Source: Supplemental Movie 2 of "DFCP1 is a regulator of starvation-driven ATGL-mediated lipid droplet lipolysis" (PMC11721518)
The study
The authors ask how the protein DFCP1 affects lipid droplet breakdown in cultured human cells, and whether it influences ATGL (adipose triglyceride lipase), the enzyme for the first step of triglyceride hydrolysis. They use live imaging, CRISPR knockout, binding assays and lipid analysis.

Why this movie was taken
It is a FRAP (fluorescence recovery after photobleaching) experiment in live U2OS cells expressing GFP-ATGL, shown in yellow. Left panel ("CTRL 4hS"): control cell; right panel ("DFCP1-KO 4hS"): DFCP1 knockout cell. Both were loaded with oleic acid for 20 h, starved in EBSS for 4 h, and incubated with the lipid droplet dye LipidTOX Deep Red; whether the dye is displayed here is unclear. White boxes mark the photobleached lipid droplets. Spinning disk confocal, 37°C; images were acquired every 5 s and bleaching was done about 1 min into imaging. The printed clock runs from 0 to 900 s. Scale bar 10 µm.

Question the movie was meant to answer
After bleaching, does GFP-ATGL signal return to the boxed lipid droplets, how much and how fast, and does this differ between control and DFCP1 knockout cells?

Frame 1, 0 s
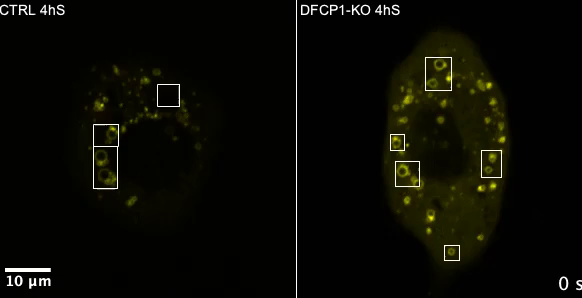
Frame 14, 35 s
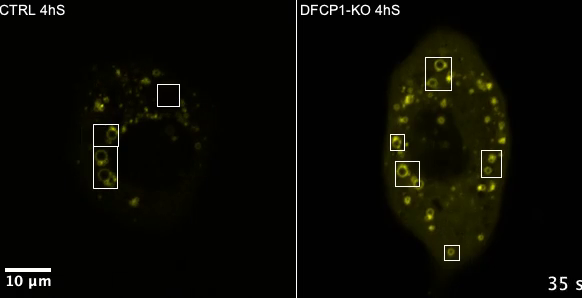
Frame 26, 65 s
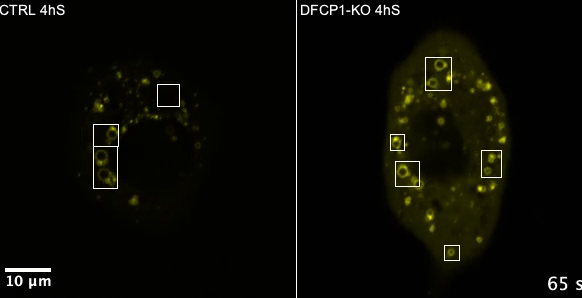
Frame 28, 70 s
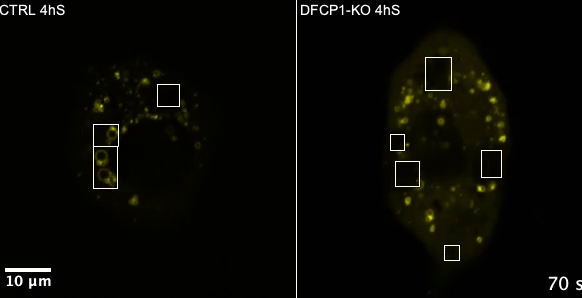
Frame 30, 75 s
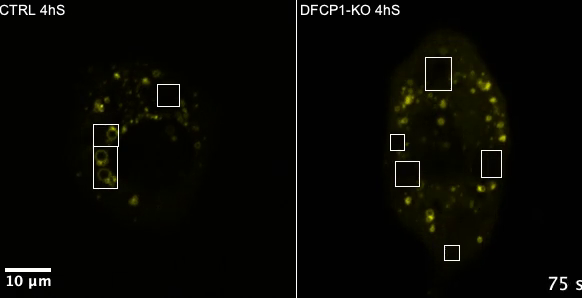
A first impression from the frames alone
Droplets sharing one bleach box and the same cytoplasm reload very unequally. Seen: the upper box starts with two rings and a bright compact spot at its edge, but only the upper ring clearly returns. The right-flank box starts with a bright upper droplet and a ring below it, and only the lower ring returns. Inference: with nearly the same bleach and local supply, the droplets themselves probably differ in available binding sites, CGI-58 or perilipin coat, or ER contact. The bright compact objects are among those that fail to return, so they may hold ATGL in a non-exchanging form. Loss of a droplet from the focal plane is the main alternative, though a dark core remains at the failed ring in the upper box.

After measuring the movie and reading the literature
Neighbouring fat droplets regain lipase very unequally
In one starved DFCP1-knockout cell, five of eight bleached droplet objects regained roughly a third to a half of their fluorescent ATGL lipase within 15 minutes while three beside them regained under a tenth, and for at least one of those three the paper's lipid-dye images show the droplet still in place.

The decisive tests of cause cannot be run here: there is no z-stack, no measurable dye channel, no second starved knockout cell and no marker of CGI-58, perilipin or ER contact. What follows concerns one cell.

ATGL starts fat breakdown at the droplet surface. The source paper bleached GFP-ATGL on droplets and found more signal returning when DFCP1 is missing. Do droplets bleached together refill alike? In this cell they do not. In the upper box the upper ring regained 0.43 of its prebleach signal, the lower ring 0.04 and an edge spot 0.03. In the right box the lower ring regained 0.49 and the bright upper object 0.08. Overall 5 of 8 objects recovered and 3 did not; both boxes that fully enclose more than one object were unequal. A second measure agreed. Floors after bleaching were alike within pairs, and the failing ring began about as bright as recovering ones. The edge spot is weak evidence, being only partly bleached.

Loss of focus was the main doubt. Figure 4B prints the lipid dye for this cell. The spot matching the failed ring persists at 300, 635 and 1060 s, by eye no dimmer than at the start, without an ATGL ring. For the right-hand object the dye also persists but changes shape, and a faint smudge of GFP lies nearby, so that case is only moderate.

Bleaching roughly halved cytosolic GFP outside the boxes, yet 14 of 15 bright unbleached objects that could be followed kept 0.72-1.07 of their signal after background subtraction. That hints at slow exchange. Against it, raw peaks dimmed to 0.64-0.97, one object fell to 0.52, and tracker jumps were removed by hand. Recovery of rings A and E, background-subtracted, is about 0.56 and 0.66, more than the cytosolic pool alone predicts, so supply from other droplets or membranes is possible.

The best reading, about 65% likely, is a difference between droplets in reloading ATGL. Why is untested, and compactness is not the rule, since the best failure is a ring. Other movies give no clean repeat: the KA-rescue cell refills evenly and the inactive-ATGL pair is confounded.

The paper shows the failing ring in small panels but reports means. Droplet subsets that receive certain ER proteins are known; what remains new is unequal ATGL recovery on neighbours, in one cell. Rescoring the existing two-channel recordings droplet by droplet would test it.

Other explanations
Loss from focus or box: about 8% for B, 20% for D, 30% for C. Persistent dye argues against it, but matching is by eye on a printed figure, with GFP and dye panels slightly offset.
Unequal local supply: about 10%. Local background after bleaching is similar round A and B (about 11.5-12), but ER supply is not visible.
Unequal bleaching or photodamage: about 5%. Floors are similar within each box; damage itself is untested.
Display scaling or compression: about 3%. A and E are plain at the same scaling, and B is absent in the printed figure too.
Lateral refilling from unbleached neighbours, rather than from the cytosol, for recovering rings: cannot be excluded; background-subtracted recovery of A and E exceeds the remaining cytosolic fraction (see report).
Aggregated overexpressed GFP-ATGL on D and C: possible, and would make those two less interesting.

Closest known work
Nearest opened: PMC9481466 (passages). GPAT4 enriches at a subset of droplets after cell fusion, about 69% of them with a Sec23 focus; HSD17B11 reaches only some droplets. Same: droplets in one cell differ in protein supply. Differs: other proteins, initial targeting, not turnover of ATGL already bound.
PMC3913038 (passages): ER bridges dependent on Arf1/COPI, with TG-synthesis enzymes on a subset of droplets; ATGL proposed to use the same route. Differs: no side-by-side ATGL recovery in the passages read.
PMC11721518 (source, opened): same data, averaged.
PMC3138737, PMC2586367 (abstract openings only): GBF1/COPI and delivery of lipases to droplets.
Left as new: unequal ATGL recovery on neighbours bleached together, in one cell. Five searches (33-36, 38) found no such report, but they cover titles and abstracts only.

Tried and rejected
Automatic angular ring fit (first half of) locked onto box lines for B, E, G and H and was discarded; bright caps on rings A, F and G therefore remain unquantified, though by eye they seem not to return. The tracker of unbleached objects jumped to neighbours for several of its 32 starts; among the 19 brightest, 4 had end ratios of 1.68-3.11 and were dropped by hand, a selection made after seeing the values. My earlier claim that recovering rings reach the ceiling set by the depleted cytosol is withdrawn: after background subtraction A is about 0.56 and E about 0.66, above the remaining cytosolic fraction of 0.44-0.48. Movie 4 KA showed no split.

